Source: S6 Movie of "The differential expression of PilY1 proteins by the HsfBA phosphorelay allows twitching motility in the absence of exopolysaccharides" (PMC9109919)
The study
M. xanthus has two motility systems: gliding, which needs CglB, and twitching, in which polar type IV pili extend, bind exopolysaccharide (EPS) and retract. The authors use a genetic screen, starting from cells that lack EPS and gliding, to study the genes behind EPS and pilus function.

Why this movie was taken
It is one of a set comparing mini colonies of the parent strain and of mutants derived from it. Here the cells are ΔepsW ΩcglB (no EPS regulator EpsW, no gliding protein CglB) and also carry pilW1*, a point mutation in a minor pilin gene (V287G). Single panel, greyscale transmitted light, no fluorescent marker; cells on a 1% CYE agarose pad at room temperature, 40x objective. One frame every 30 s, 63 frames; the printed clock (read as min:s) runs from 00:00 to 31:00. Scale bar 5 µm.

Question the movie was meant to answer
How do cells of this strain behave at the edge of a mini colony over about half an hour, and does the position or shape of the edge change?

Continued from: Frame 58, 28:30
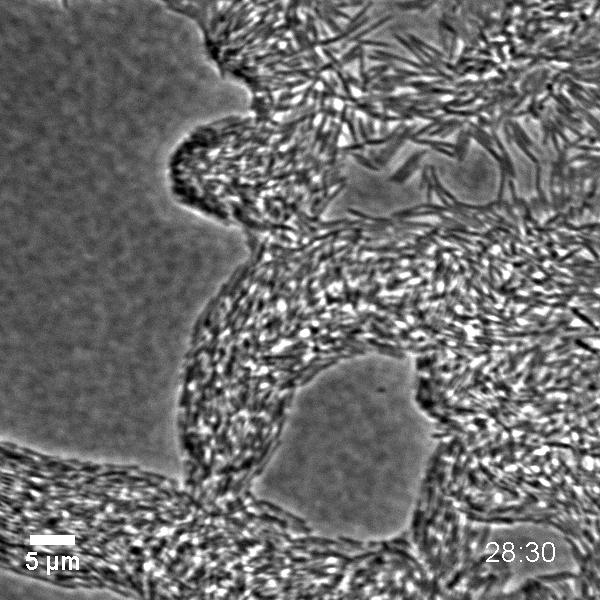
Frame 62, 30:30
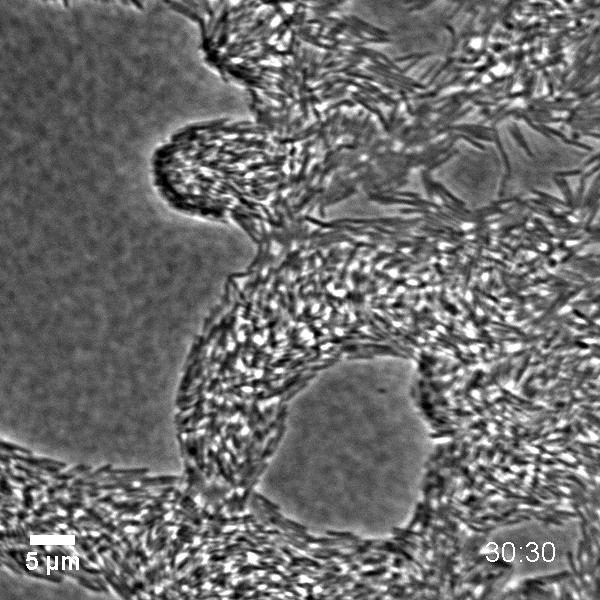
The middle lobe has no free tip left now that it meets the lower group, and it has stopped extending, while the free upper lobe kept its pace, gaining about 2 µm in 2 minutes. The middle lobe's outer flank also stayed fixed, but it had already nearly stopped before the two groups touched, so contact did not cause that. Cells along a flank may simply lie parallel to the rim and pull lengthwise, probably with pili, so little force points outward. The bridge held but thinned into a low-contrast patch, and a few rods now project from the lower group's upper flank, still attached.

Inside, the nearly motionless raft did not stay isolated. By 29:00 it was part of a flat, side-by-side sheet, which by 30:30 filled much of the space behind the upper lobe. Movement resuming on contact fits neighbour-dependent pulling, and this filling lasts longer than earlier ones, so the interior does not simply drain forward.

Near the end of the movie, the edge has clearly moved and changed shape through cohesive groups, with no clear escape.

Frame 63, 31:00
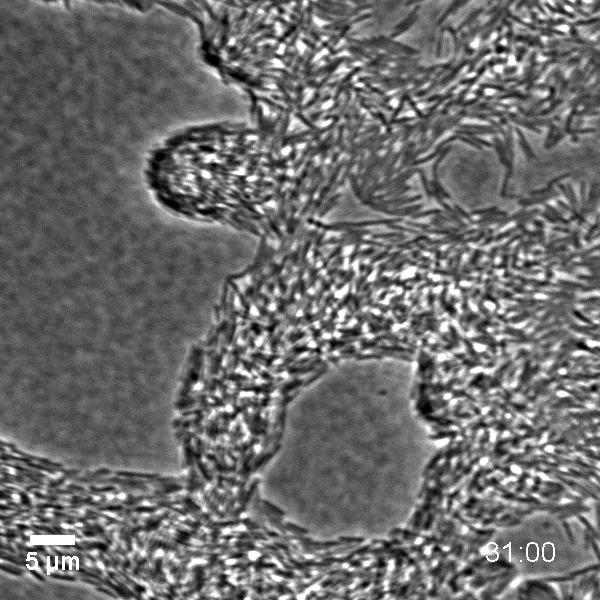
The colony now extends at its one remaining free tip in view. The upper lobe gained about 0.7 µm in these 30 seconds, slightly above its usual pace, while the middle lobe's outer flank and the upper margin, which also face bare agar, stayed nearly put. A bare edge is therefore not enough for advance. Packed cells again span the middle lobe's bridge to the lower group, so the thinning noted at 30:30 was brief. The projecting rods now lie mostly along the lower group's flank, another case of loosened cells regrouping.

Inside, the flat sheet has persisted but reorganised into a fan of side-by-side rods with a curved edge, and the bare wedge beneath it has shrunk. Rods also line the neighbouring gap more continuously. This favours cells moving against one another, probably by pilus retraction, over slow growth.

Over 31 minutes, cohesive groups moved and reshaped the edge, fused and enclosed bare agar, with no clear escape. In the companion movie of the ΔepsW ΩcglB parent the edge shifts by no more than about 1.5 µm in the same time, so this spreading goes with *pilW1\. That is consistent with altered pili working with little or no EPS, but neither is visible here.

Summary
*M. xanthus* cells without CglB should rely on type IV pili for active movement. In other work minor pilins prime and tip these pili (PMC7541494), and EPS, which needs EpsW, is the preferred anchor for their retraction (PMC4671073). Here the colony nevertheless spread as cohesive groups. The middle lobe advanced about 15 µm by 14:00 and 29 µm by 24:30, while much of the upper margin hardly moved. The lower group, in view from about 05:00, averaged about 1.4 µm/min from 14:00 to 20:30 and 2.5 µm/min from then to 24:30. A stretch of upper rim was recruited from 14:00 and became a new lobe. Neighbouring groups fused at 18:30, 23:30 and 28:00, the last enclosing bare agar. Behind the fronts, the dense mass opened into sparse rods that repeatedly emptied and refilled gaps. This pace, unevenness and reshuffling argue against growth. Pilus retraction, on neighbours or on the agar, is the probable engine, but pili are unseen.

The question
The movie answers the descriptive question clearly. The edge moves and changes shape: lobes are short at 00:00, the middle one and the lower group protrude by 14:00, they are long at 24:30, and they are joined around bare agar by 31:00. Edge cells stay in groups; projecting rods regroup, and none clearly escapes. Advance is local, since other stretches stay nearly fixed.

The companion movies sharpen why. In the ΔepsW ΩcglB parent the edge shifted by at most about 1.5 µm in 31 minutes, although some of its cells still rearranged. In ΔpilA ΩcglB the cells stayed essentially frozen for 5 minutes. The cell pattern inside this colony was mostly replaced within 30 seconds (correlation about 0.2, against 0.7 in the parent and 0.8 in ΔpilA). So spreading goes with *pilW1\, and passive wetting of a mini colony alone is unlikely to produce it. These are single fields per strain, and none shows pili or EPS: altered pili might need less EPS, or the mutation might affect EPS itself. Pilus dependence of this strain's spreading still needs *pilA* removed from it.

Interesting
1. Rounded tips advance while flanks and notches often stall (20:30–31:00). The middle lobe's outer flank had almost stopped by 26:00–27:00, before its tip met the lower group, so contact did not stop it. Cells aligned along a lobe may pull lengthwise and extend only its tip. Fairly sure of the pattern, unsure of the cause. Test: track sparsely labelled cells and compare alignment with local edge speed.

2. Interior cells thin to a sparse layer, then form short-lived fans and rafts (20:30–31:00). Movement may depend on contact between neighbours, with reversals refilling gaps. Fairly sure of the rearrangement; contact dependence is tentative. Test: track single cells at different densities, with and without *pilA*, and in a reversal-defective *frz* mutant.

3. Groups merge within about a minute of contact, yet enclosed agar stays open. Cells may cohere without normal EPS, through pili, other surface molecules or residual EPS; a shared liquid film is an alternative. In other work EPS-negative cells move with pili where methylcellulose favours binding to polystyrene (PMC4731782), so another anchor is possible. Low confidence in mechanism. Test: stain EPS, label pili, and vary agar wetness.

